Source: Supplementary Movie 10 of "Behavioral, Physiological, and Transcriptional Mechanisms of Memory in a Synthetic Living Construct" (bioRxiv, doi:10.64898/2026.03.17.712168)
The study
The authors make basal Xenobots, self-moving balls of tissue grown from stage-9 Xenopus laevis ectodermal explants ("animal caps") with no sculpting, scaffold or genetic editing. They have no nerves or muscles; multiciliated cells on the surface move them. The authors study their movement and test how they respond to chemical stimuli.

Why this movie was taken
It is part of the basic description of the flows around unstimulated Xenobots, which are sorted by movement into spinners, rotators and arcers/straight-liners. This one is labelled Arcer/Straightliner. Fine carmine particles were added to the medium as tracers, and the Xenobot was filmed in a depression slide under a dissecting microscope at 33 frames per second. The single panel is not the raw image but the velocity field computed from the particles by particle image velocimetry (PIVlab), over 40 frames. Black arrows give local flow direction; color gives speed, from dark blue (0.01) to dark red (9.4), in units of 1e-05 m/s. No clock or scale bar is visible in the frames checked; playback speed relative to real time is not stated.

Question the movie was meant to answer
How are flow speed and direction distributed around this type of Xenobot, and do they change over time?

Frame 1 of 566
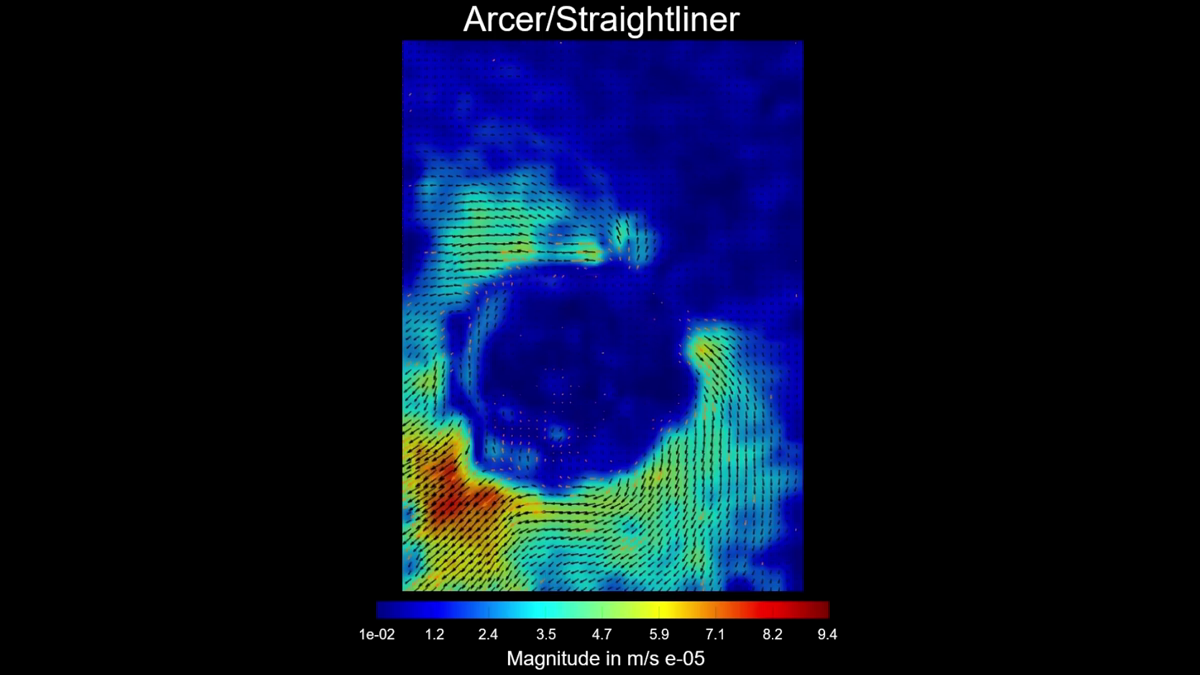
The Xenobot is a ball of frog ectoderm driven by multiciliated cells on its surface. In Xenopus epidermis, each such cell carries many dynein-powered motile cilia and sits among secretory cells and ionocytes. Planar polarity aligns the beat, so neighbouring cells push water together. At this size viscosity dominates, so movement depends on where cilia beat and which way they point, without nerves or muscles. The experiment asks how that pumping is distributed and whether it changes.

Here the Xenobot, the rounded low-speed area, is already pumping unevenly. Water sweeps along both flanks from a nearly still sector and leaves on the opposite side. The weaker flank drives about 3–6 × 10⁻⁵ m/s. The stronger stream starts abruptly at a local hotspot, follows the body, and speeds up into an outflow near 8 × 10⁻⁵ m/s. Abrupt starts suggest patches of active, aligned ciliated cells beside sparse, idle or poorly aligned ones, though cilia are not visible.

Because the streams circle the body in opposite senses, their torques should partly cancel, leaving net thrust away from the exit; the imbalance could bend that path into an arc. Just inside the outflow-side margin, a thin band moves at about 1–2 × 10⁻⁵ m/s, opposite to the water beside it. It may be the tissue itself being carried along. The deeper interior reads nearly still, but smooth tissue gives tracking little to follow, and one frame cannot show travel.

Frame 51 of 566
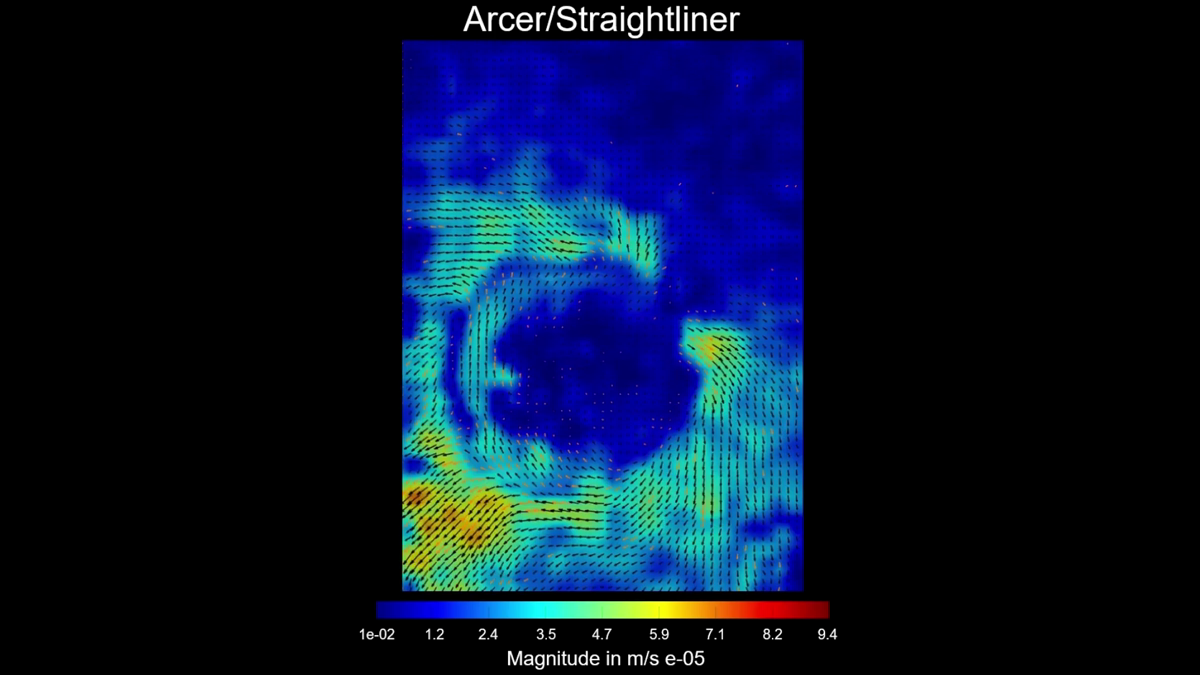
The Xenobot keeps the same pumping layout while the strength of each stream fluctuates. Water still passes along both flanks from the quiet sector and leaves opposite it, as expected if ciliated patches and their beat directions stay fixed in the epithelium. The outflow drops from near 9 to about 7 × 10⁻⁵ m/s, recovers, then weakens below 7. The hotspot at the start of the stronger stream fades and returns to about 6 × 10⁻⁵ m/s, only partly in step with the outflow, so the streams do not simply rise and fall together.

If the fields are consecutive camera frames, this interval covers only about a tenth of a second, too short for cilia to be rebuilt or cells to reorient. Uneven tracer sampling is a likely contributor. The band just inside the outflow-side margin strengthens to about 3 and extends along adjoining margins. Its arrows run up the outflow side, against the water beside it, and turn along the neighbouring margins as the rim of a slowly turning, travelling body would. This Xenobot's brightfield recording (Supplementary Movie 9) shows that combination, so the band is probably moving tissue, though its field-to-field strength may be tracking error.

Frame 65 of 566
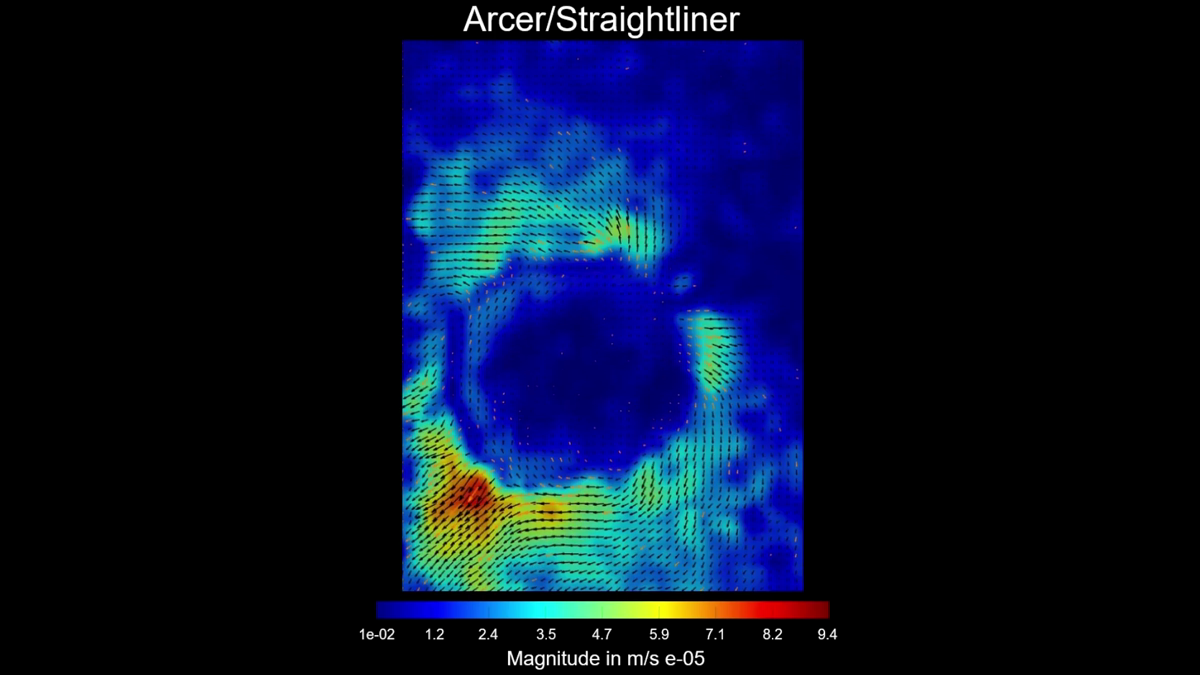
The Xenobot keeps the same two-flank pumping pattern, but its local drive is redistributed in one abrupt step. The hotspot that starts the stronger stream falls from about 6–7 to 4–5 × 10⁻⁵ m/s, while the start of the opposite stream rises to about 5–6. The two flanks are thus briefly near parity at their upstream ends, so the imbalance I suggested might bend the path is not constant. Farther along, the stronger stream quickens, and the outflow peak returns to about 9, now close against the body.

If this step is one camera interval (about 30 ms), water at these speeds moves only about 3 µm, so the peaks probably did not drift to new places. Xenopus epidermal cilia beat at about 20–30 Hz, but those within one multiciliated cell are spread across the beat cycle (PMC7616087), which should smooth out beat phase over a whole patch. Uneven tracer sampling is therefore the likelier source of much of this step. The band inside the margin thins to about 1.5–2 but remains; a body turning and travelling steadily could still read unevenly where its tissue offers little texture.

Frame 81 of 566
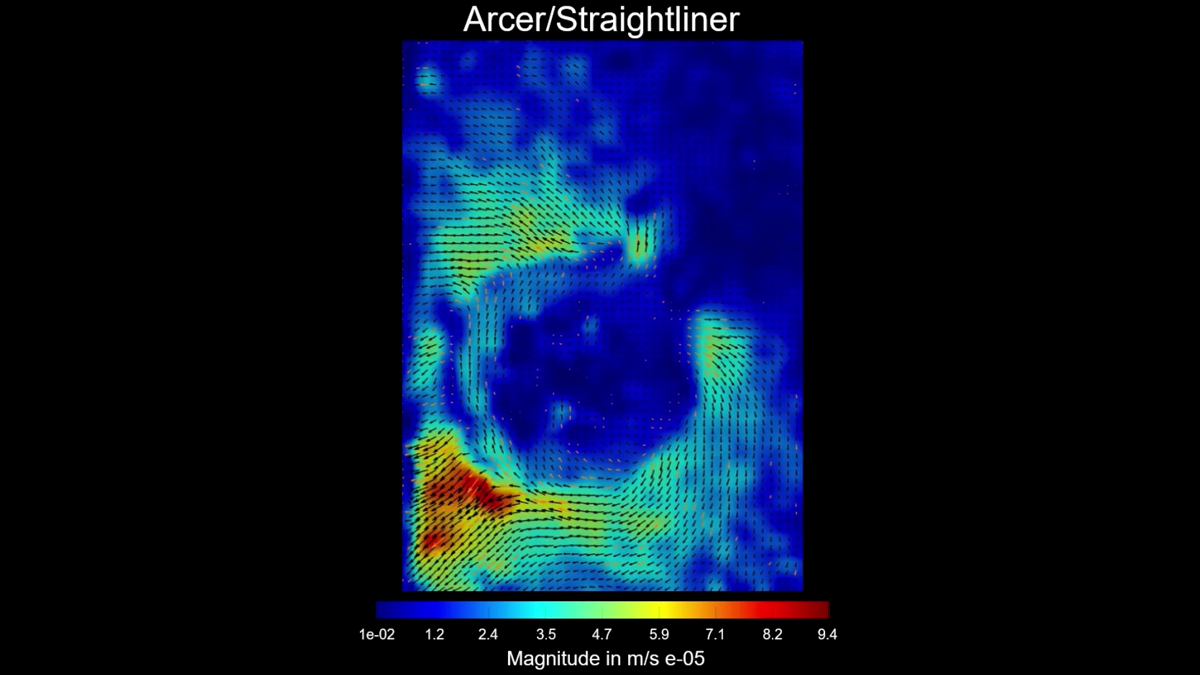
The Xenobot strengthens its outflow in one step, while its two upstream ciliary drives barely gain. Speeds near 9 × 10⁻⁵ m/s now cover a wider area, with a second peak farther from the body, yet the stronger stream still starts at about 4–5 and only broadens. The extra outflow is therefore probably not just water passed along from upstream: ciliated cells nearer the exit may be adding force, or water may be drawn in from above or below the imaged plane. Tracer sampling could also shift these peaks.

The opposite flank narrows at its start, still near 5, but quickens downstream, which fits several patches fluctuating separately. The still sector stays quiet, so the layout of drive persists.

Motion inside the outline strengthens again as a band along the outflow-side margin, with isolated spots deeper in. The band keeps its place and still runs opposite to the water beside it, which favours rim tissue carried by the moving body over surface water; its changing strength is probably measurement error.

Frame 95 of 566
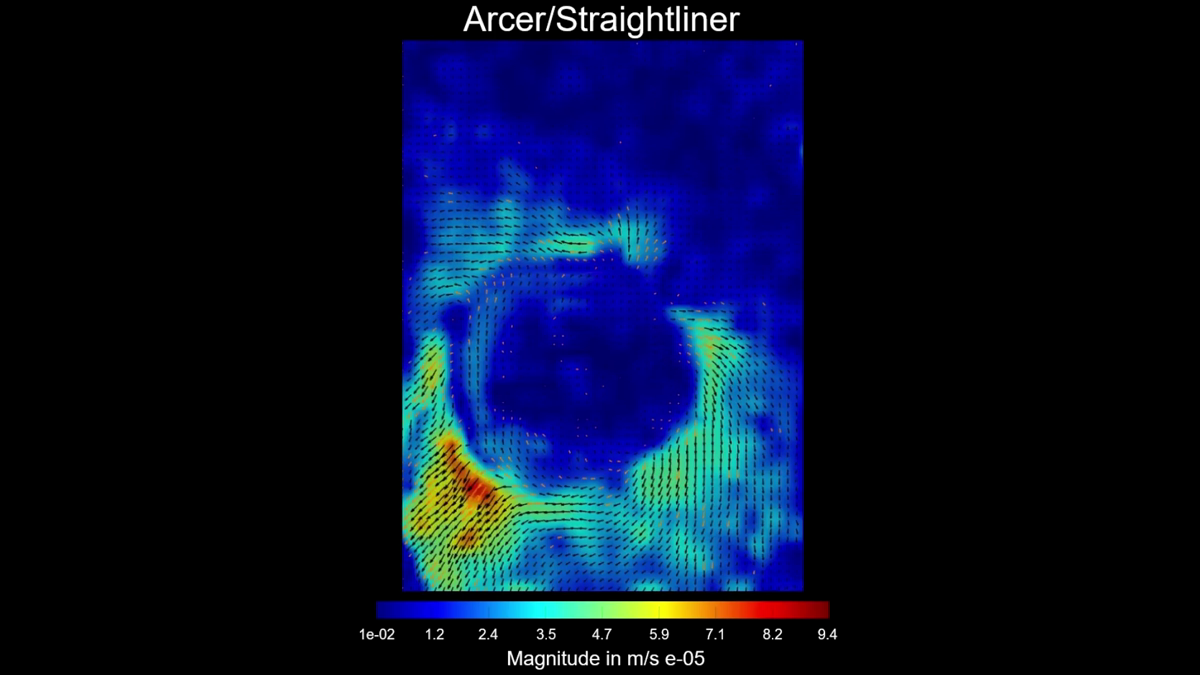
The Xenobot's pumping weakens across much of the field in one step, though its layout holds. The weaker flank loses most: its broad stream at about 5–6 × 10⁻⁵ m/s falls mostly to 2–4, leaving a thin, faster strip near the epithelium. Ciliated patches there may have lost drive, since viscous flow shrinks almost at once with force; uneven tracer sampling could also do this.

The drop is not uniform. The other flank quickens beside the body to about 4–5 while its later stretch slows, and the outflow narrows but still peaks near 8 against the surface. Water entering the outflow from the weaker flank's side also quickens despite slower flow upstream, which fits local drive near the exit.

The band just inside that margin weakens but still runs back from the exit toward the weaker flank, against the water outside it. That fits rim tissue carried forward and turned by the body; the quiet centre does not contradict this, because smooth tissue is tracked poorly.

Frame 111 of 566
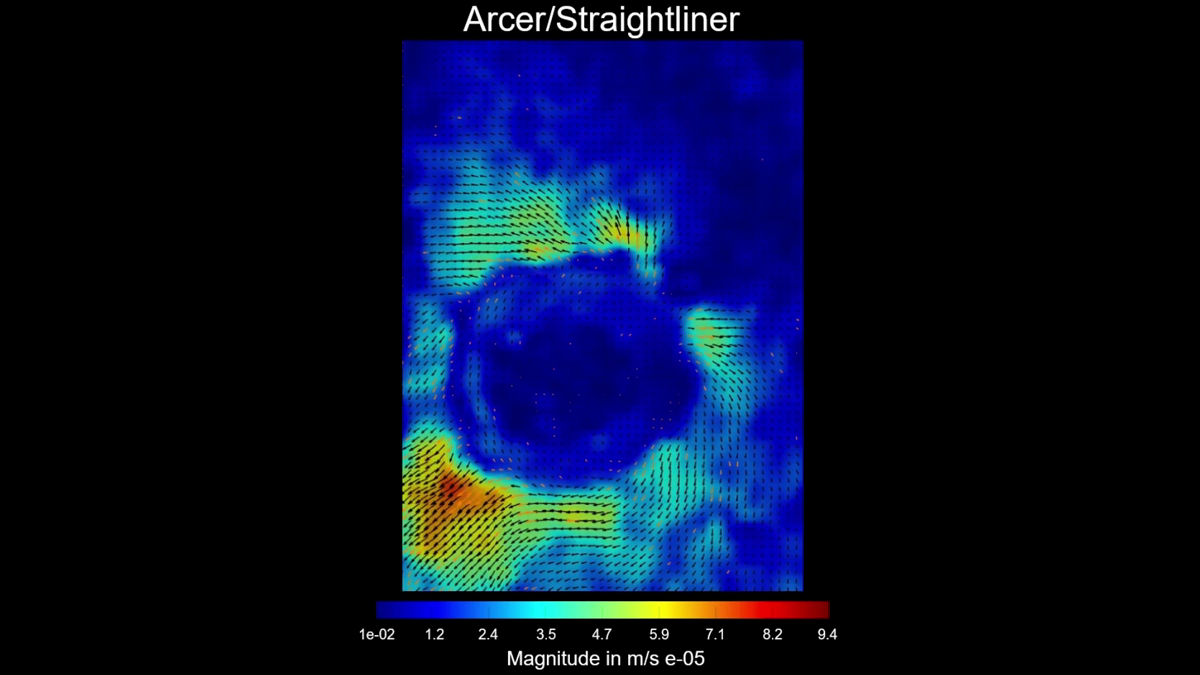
The Xenobot restores the upstream drive on its weaker flank in one step, so the loss I noted before was brief, not a lasting shutdown of ciliated cells. Beside the still sector, water turns away from the epithelium and along the flank at about 6–7 × 10⁻⁵ m/s, with a broad 4–5 stream beyond. This start now outpaces the opposite one (about 5–6), so the upstream imbalance has reversed.

Downstream segments do not follow. The recovered flank slows to about 2–4 before the outflow, and the other slows mid-flank but quickens to 5–6 near the exit. The outflow spreads but peaks only near 7–8. These segments change independently of one another, as separate patches or uneven tracer sampling would both allow; exchange above and below the plane may help supply the streams.

The inner marginal band weakens again, while the quiet sector and outflow stay put, as expected for ciliated patches fixed in the tissue.

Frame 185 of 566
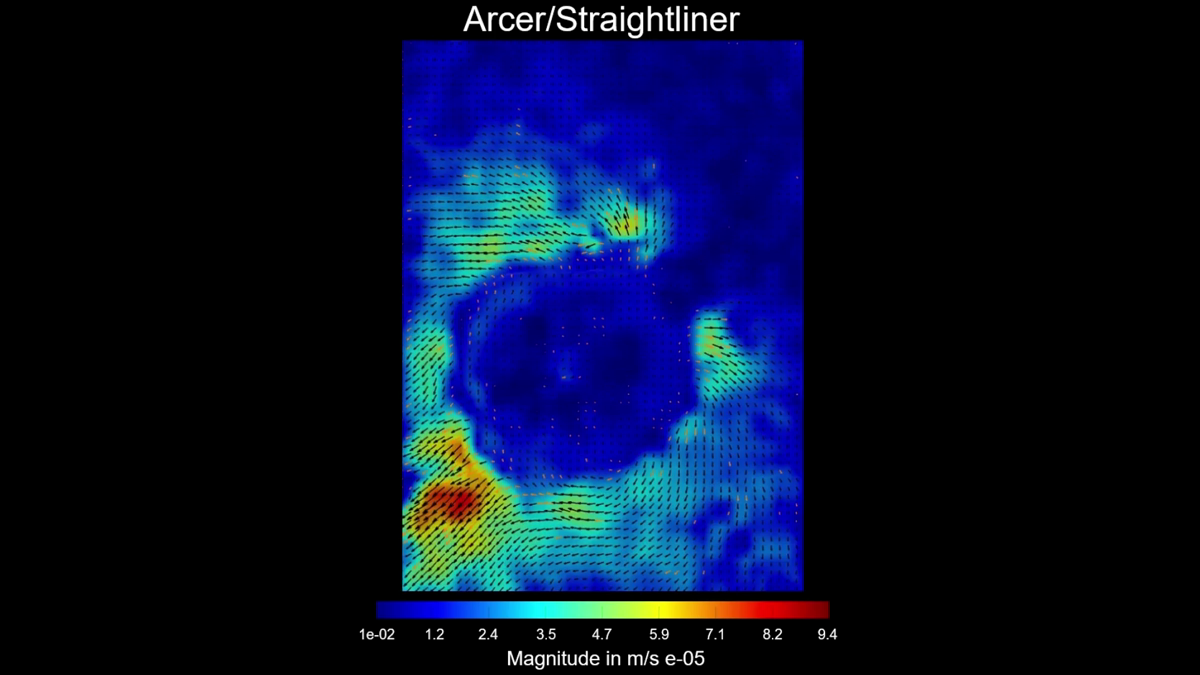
The Xenobot holds a fixed pattern of pumping through about five more fields, and the fluctuations around it show no lasting trend. Both upstream starts stay anchored to the same stretches of epithelium at roughly 5–6 × 10⁻⁵ m/s, and the outflow varies between about 7 and 9. This fits ciliated patches set by tissue layout and polarity. Each field differs from the last with little carry-over, which points more to tracer sampling than to slow changes in the cells.

The links between patches vary most. The last stretch of the weaker flank strengthens into a continuous stream near 5–6, then breaks up and partly rejoins. Midway along the other, flow weakens, quickens to about 4–5, and weakens again, without a matching change in the outflow.

Just inside the margin, the band surges to about 3–4 and nearly vanishes one field later while the deeper interior stays quiet. Its place and direction still fit the rim of a turning, travelling body, but a swing this large within one field is probably tracking error.

My "stronger" and "weaker" labels do not describe a steady difference; any curved path would depend on time-averaged thrust.

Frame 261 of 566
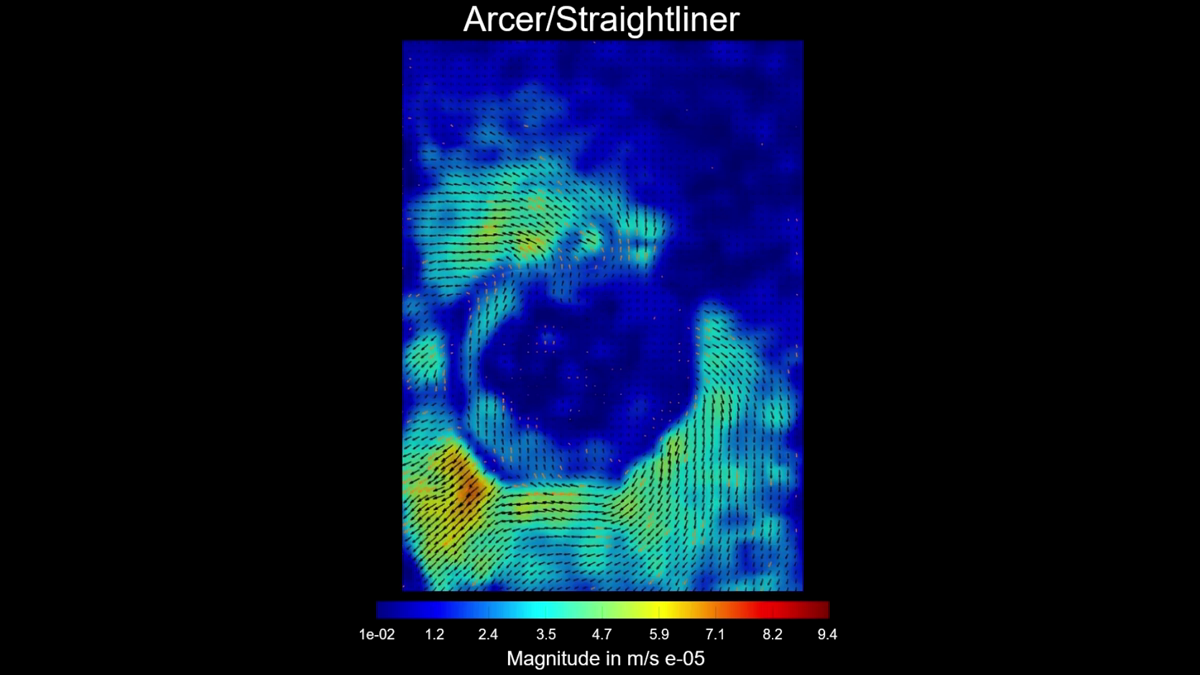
The Xenobot ends this interval with a continuous stream along the flank whose middle had been fluctuating, so water now runs without a break beside the epithelium at about 4–5 × 10⁻⁵ m/s, from its start by the still sector to the exit. The outflow does not gain from this: it peaks near 9 over most of these fields, then falls to about 7 in the last. That mismatch allows for ciliated cells near the exit setting the peak locally, though tracer sampling could produce it too.

The opposite flank surges, drops, surges and partly drops again from field to field. At the end its start is only about 3–4 while mid-flank holds 5–6. If fields are 30 ms apart, changes this fast and this uncorrelated are probably largely uneven tracer sampling.

The band inside the outflow-side margin is broad again, at about 2–3.5, and continues along the adjoining margin. The opposite margin stays quiet. A body that travels and slowly turns should look like this: on the outflow side the two motions add, and on the opposite side they nearly cancel. Whole-body turning is therefore supported, while the quiet centre probably reflects poorly tracked smooth tissue.

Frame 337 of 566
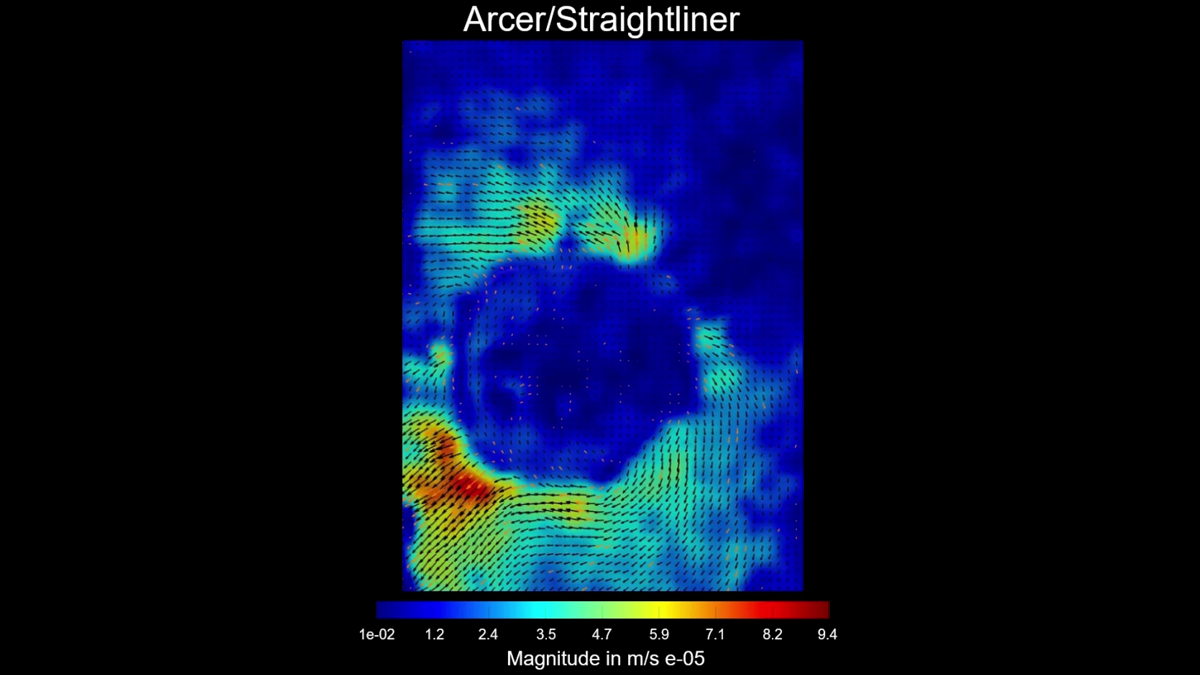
The Xenobot makes its broadest outflow surge so far just as one of its flanks supplies less. Within about two fields the continuous flank stream collapses to roughly 2–3.5 × 10⁻⁵ m/s while the outflow widens above 9. The opposite flank holds its speed, so the fall in supply is one-sided, and over the fields so far the outflow shows no consistent relation to either start. The outflow then shrinks, returns, dips to about 7 and ends near 9, so this is fluctuation rather than a trend. Ciliated cells near the exit may add to the peak, or water may arrive from above or below, but uneven tracer sampling could produce one such coincidence.

The collapsed flank only partly recovers, now in separate stretches near 3.5–4.5. The opposite flank regains a start near 6, and a narrow slow gap recurs at about the same place between it and the next fast stretch. That probably marks a boundary between two ciliated patches.

The inner marginal band disappears during the strongest outflow and then returns. The brightfield recording shows the body moving on, so this loss is probably a tracking failure rather than a stop; why it tends to coincide with strong outflow is not clear.

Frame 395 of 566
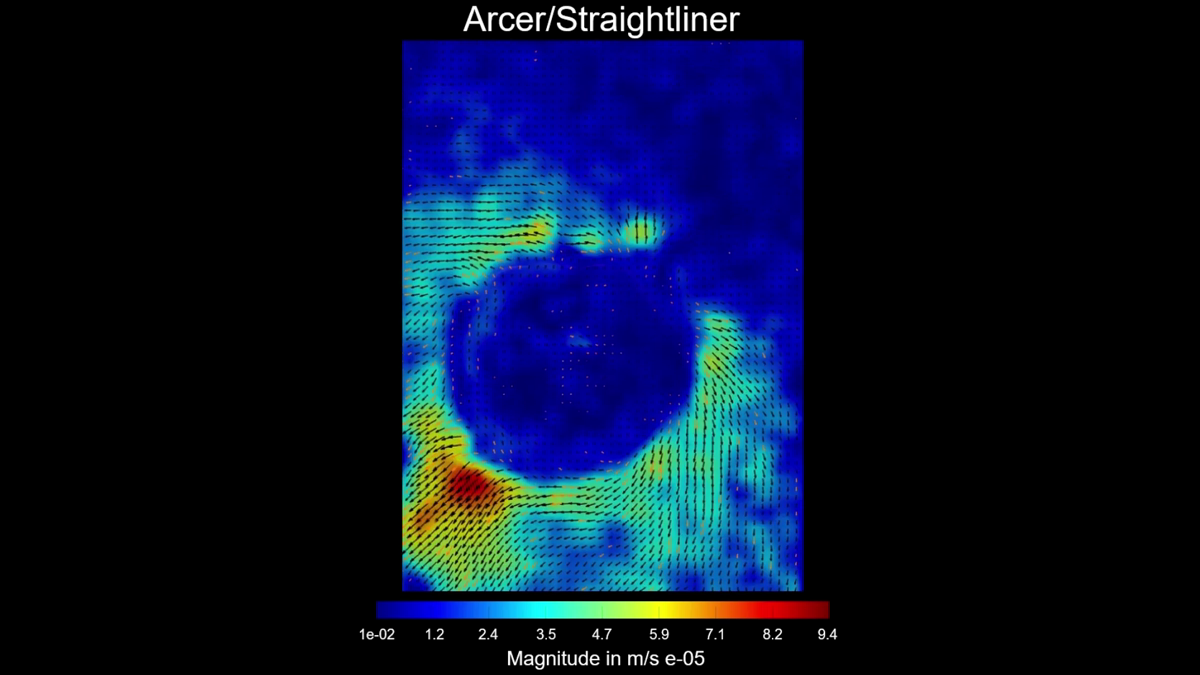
The Xenobot shifts drive between its ciliated patches over about four fields without moving them. On the flank with the recurring gap, flow contracts, surges to about 6 × 10⁻⁵ m/s as a broad merged stream, then shrinks to three separate sources beside the epithelium. These reappear in nearly the same places, supporting distinct ciliated patches. The source nearest the still sector seems to push water almost straight out from the body; with little in-plane inflow beside it, water probably arrives from above or below.

The outflow dips to about 7, recovers, weakens again to about 7 during that surge, then exceeds 9 as the sources shrink. The flank that collapsed earlier rises, falls to 2–3.5, then regains a nearly continuous stream at 4–5. No fixed relation to the outflow emerges, so output may be locally set, though tracer sampling may add much of the variation.

The inner marginal band is clearer when the outflow is weaker. It keeps the place and direction expected of rim tissue on a travelling, turning body, so the change in strength says more about tracking than about the body stopping and starting.

